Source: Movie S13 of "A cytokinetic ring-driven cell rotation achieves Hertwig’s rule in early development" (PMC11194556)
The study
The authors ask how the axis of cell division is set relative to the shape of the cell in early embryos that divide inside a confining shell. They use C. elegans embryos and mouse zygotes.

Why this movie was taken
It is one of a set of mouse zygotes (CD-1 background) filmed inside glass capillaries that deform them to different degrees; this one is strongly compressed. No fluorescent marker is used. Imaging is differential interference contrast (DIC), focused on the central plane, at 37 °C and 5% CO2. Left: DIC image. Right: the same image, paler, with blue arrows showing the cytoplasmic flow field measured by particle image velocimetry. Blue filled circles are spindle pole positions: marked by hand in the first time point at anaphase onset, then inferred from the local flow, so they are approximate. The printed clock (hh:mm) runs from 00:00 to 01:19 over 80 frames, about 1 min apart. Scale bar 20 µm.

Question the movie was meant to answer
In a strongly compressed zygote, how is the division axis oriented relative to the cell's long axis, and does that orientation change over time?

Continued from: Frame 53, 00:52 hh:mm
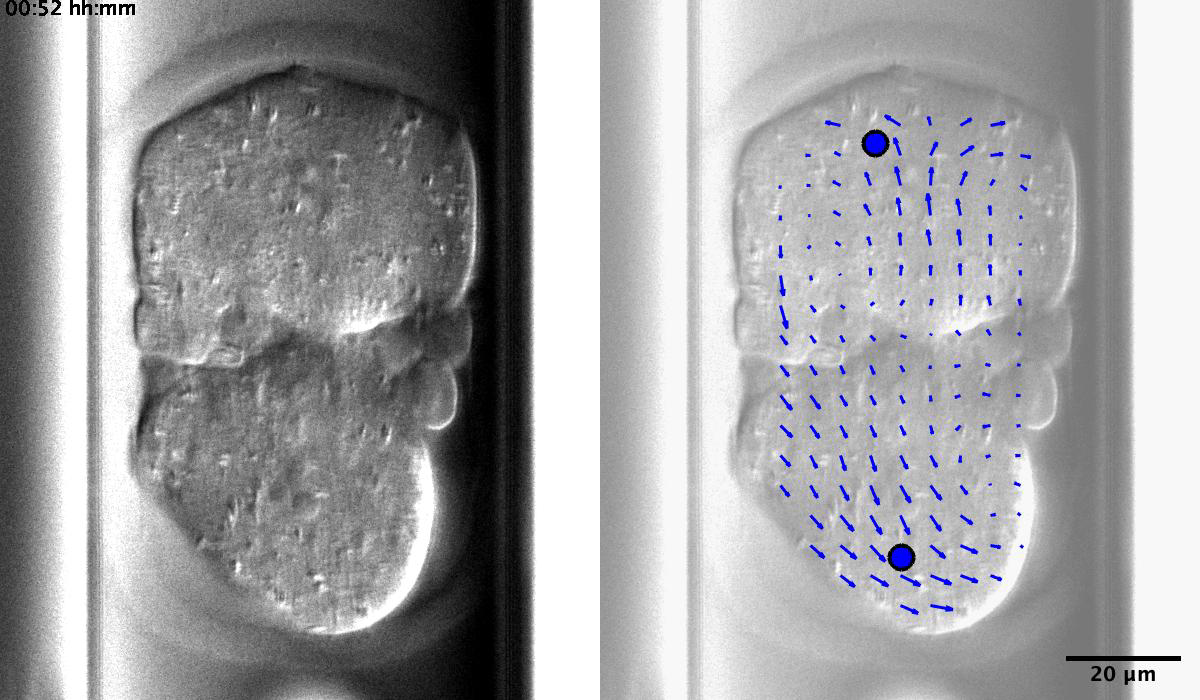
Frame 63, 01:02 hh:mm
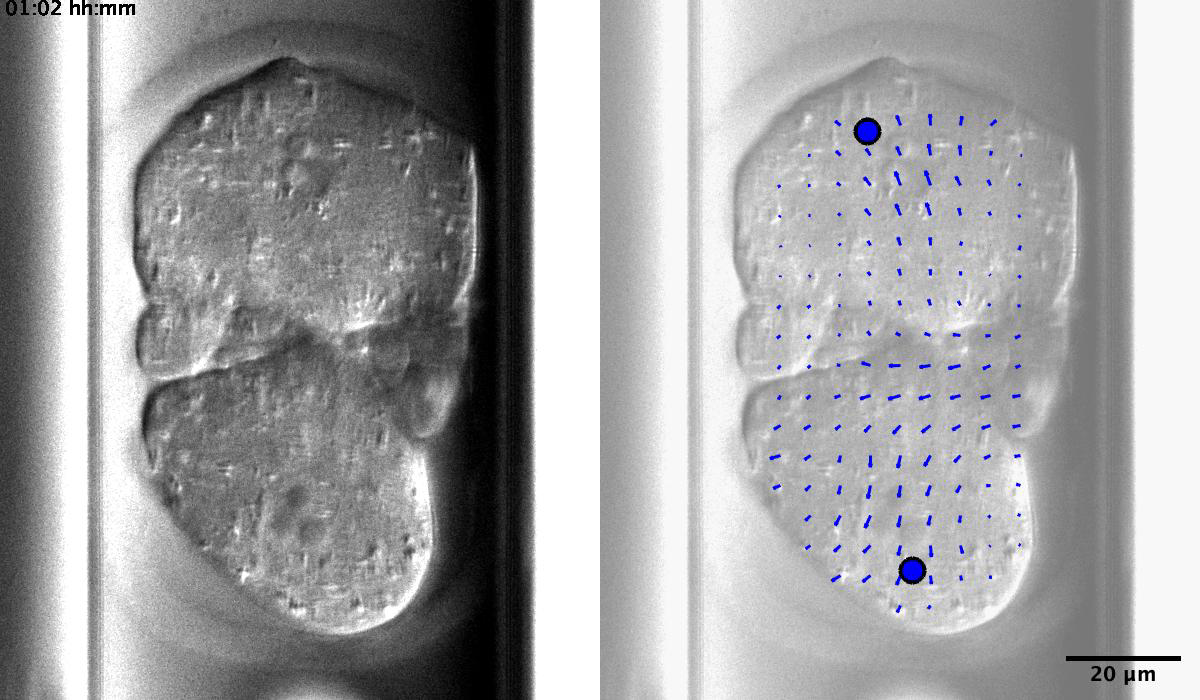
The zygote is passing from furrowing into two blastomeres with reassembling nuclei. In both daughters the smooth rounded bodies grow clearer and larger: two stacked lengthwise on the polar-body side, each about 4–5 µm across, and two or three near the sister's centre. They are probably small re-forming nuclei, perhaps separate parental or partial ones, although nucleolus precursors within one unseen envelope could look alike. In other work, mouse parental genomes do stay apart through the first mitosis (PMC11199590).

The leading cleft's tip nearly stops after about 00:54, a few micrometres short of the opposite one, so the ring is close to its final size; full separation is unresolved. Behind it the daughters' boundary becomes a clean, continuous line as the small protrusion trapped in it shrinks away. The surface notch reopens and the shoulder below it rounds, probably because cortical tension now shapes each daughter separately. In the opposite cleft, the lower rounded body blurs and sinks against its neighbours.

Streaming weakens and changes direction within minutes. The inferred poles reach 77 µm apart and 6° of tilt, close to the cortex, whereas the probable nuclei, about 60 µm apart, remain nearly lengthwise and are the better guide.

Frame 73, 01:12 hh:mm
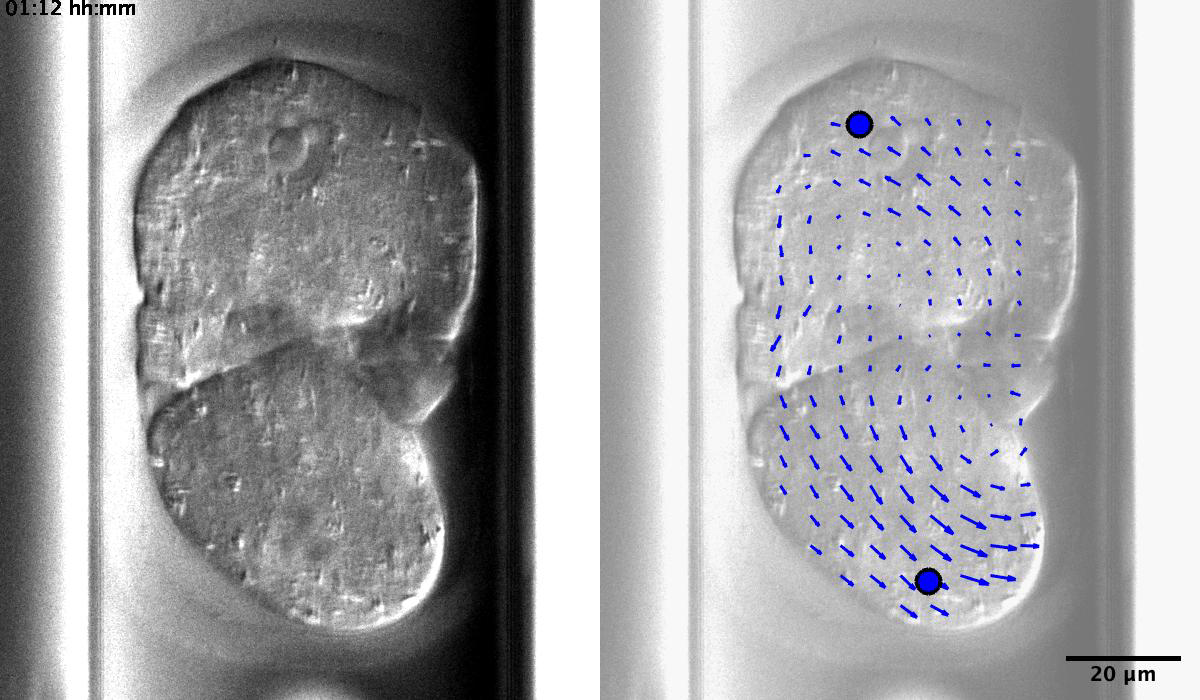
The polar-body-side daughter's nuclear bodies appear to join. Two bodies lie one beyond the other until 01:09; within a minute a single rimmed body about 7 µm across takes their place, and it stays. Fusion is likely, of nucleolus precursors within one nucleus or of small nuclei, since the new body is close to the size the two together would make; one sliding over the other, or a change of focus, could look similar. Nucleolus precursors in mouse pronuclei do fuse (PMC6101414). A smooth, granule-poor zone surrounds the body and may be the nucleus that contains it. The sister's bodies fade by 01:12 without vanishing, probably by leaving the focal plane.

The sister loses its straight-sided form and rounds. From about 01:05, and strongly by 01:10–01:12, its cytoplasm streams obliquely toward the flank below the opposite cleft, which bulges about 2 µm, so the daughter is probably shifting or rolling against its neighbour. The polar-body-side daughter flattens its lobe by the leading cleft, while the rounded body opposite is squeezed into a wedge. A narrow connection cannot be excluded.

This late movement carries the inferred poles to 81 µm and about 9° of tilt. The probable nuclei still lie nearly lengthwise, so this probably reflects settling rather than a turned division axis.

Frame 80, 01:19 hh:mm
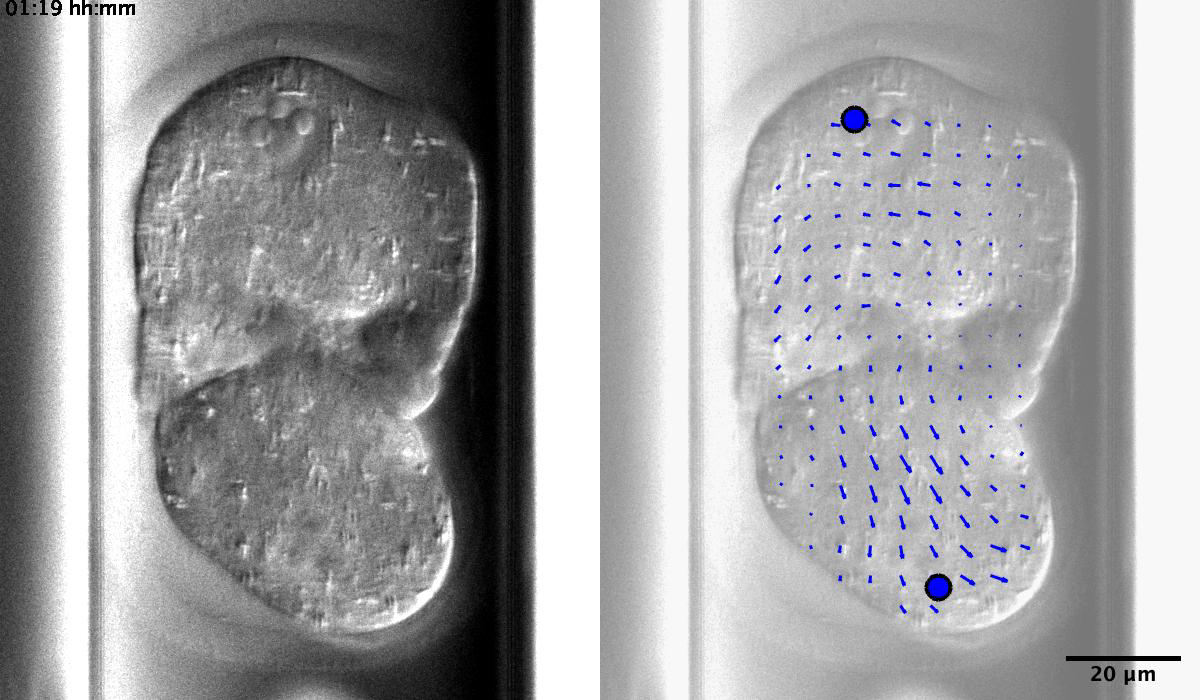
The daughter on the polar-body side continues to rebuild its nuclear structures. From about 01:15 at least three smaller smooth bodies, each about 4–5 µm, come into view along the poleward edge of the large rimmed one, which blurs but can still be made out beneath them. They probably enter focus as the group shifts or turns, rather than arising by break-up of the large body. They may be nucleolus precursors within one envelope, or separate small nuclei. An uncompressed and a slightly compressed zygote from the same study form similar clusters, so this is not evidence of damage by compression.

This daughter's gabled end softens into a dome beside a shallow dip, while the wedge in the opposite cleft rounds up, probably as tension smooths both surfaces. Cytoplasm in the sister keeps streaming obliquely, and both of its flanks shift 1.5–2 µm the same way, supporting displacement or rolling of the cell. Complete separation remains unconfirmed.

The inferred poles reach 83 µm and about 10°, yet the daughters' centres stay within about 2° of lengthwise. The embryo thus began and ended its division along the long axis; the late tilt is probably settling.

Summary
The zygote, forced into a cylinder about 90 by 60 µm, divided lengthwise. In other work, mouse zygotes build an acentriolar spindle, and an actomyosin ring then cleaves the cell across it. At anaphase onset (00:00) the hand-marked poles already lay near the long axis. Two striated bands, probably the chromosome sets with their fibres, moved from about 19 µm apart at 00:10 to 23 µm at 00:16 along the cell. Cytoplasm circulated from about 00:06, probably dragged by the cortex. From 00:13 a furrow bent in below the polar body and pushed cytoplasm toward both ends, mainly into the polar-body half.

The opposite flank took the lead after about 00:33, and the waist narrowed from nearly 50 µm (00:21) to 29 µm (00:39), about 15 µm (00:47) and less than 10 µm (00:52), then nearly stopped after 00:54. Bleb-like protrusions grew in the clefts from 00:34–00:40. By 00:52 the halves were pressed together, and by 01:02 a sharp boundary ran between them over most of the width. Probable nuclear bodies appeared in both halves by 00:39; in the polar-body-side daughter two seemed to join at 01:09–01:10. One daughter shifted against the other. Complete separation was never resolved.

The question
The division axis followed the long axis from anaphase onset through cleavage. Inferred tilt was about 4° at 00:00, 6° at 00:21 and 2° at 00:39; the striated bands lay one beyond the other lengthwise, and the furrow cut across the cell's length. The inferred axis then passed through zero and tilted the other way, about 4° at 00:52 and 10° at 01:19. By then the poles were flow-carried estimates near the cortex, whereas the daughters' centres stayed within about 2° of the long axis, so this probably reflects settling. By contrast, in a slightly compressed zygote of the same study (Movie S12) the marked poles begin about 35° off the channel axis and swing to about 5°.

The movie answers orientation clearly for this embryo, and change over time partly. Recording starts at anaphase onset, so it cannot show whether the spindle turned earlier, and tilt out of the focal plane is invisible.

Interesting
1. The furrow is one-sided, and its lead switches flanks after 00:33. In Movie S12 the furrow is also uneven, but there the flank away from the polar body goes deeper first, so the polar body does not simply mark the leading side. Ring contractility or shell contact may be uneven. I am confident of the switch, not the cause. Imaging labelled myosin II in three dimensions, with the polar body removed in some embryos, would test this.

2. The daughters look equal in area at 00:39 (ratio about 1.0), but the polar-body-side one occupies about 1.3 times the sister's area by 00:52 and about 1.35 times by 01:19, from hand-drawn outlines. Cytoplasm may have crossed the open neck, or the other cell may have rolled out of plane. I am moderately sure of the difference, unsure of any volume change. Membrane-labelled volume measurements and a photoactivated cytoplasmic tracer would separate these.

3. Several smooth bodies cluster in the polar-body-side daughter at 01:19, around a larger one left by an apparent fusion. They could be nucleolus precursors in one nucleus, which are known to fuse in pronuclei (PMC6101414), or separate small nuclei. Similar clusters form in an uncompressed and a slightly compressed zygote of the same study, so compression is unlikely to be the cause. Abnormal nuclei are reported in about 5% or fewer mouse embryos after this division (PMC11199590), which favours nucleolus precursors, but I cannot decide. Histone and lamin reporters would tell.

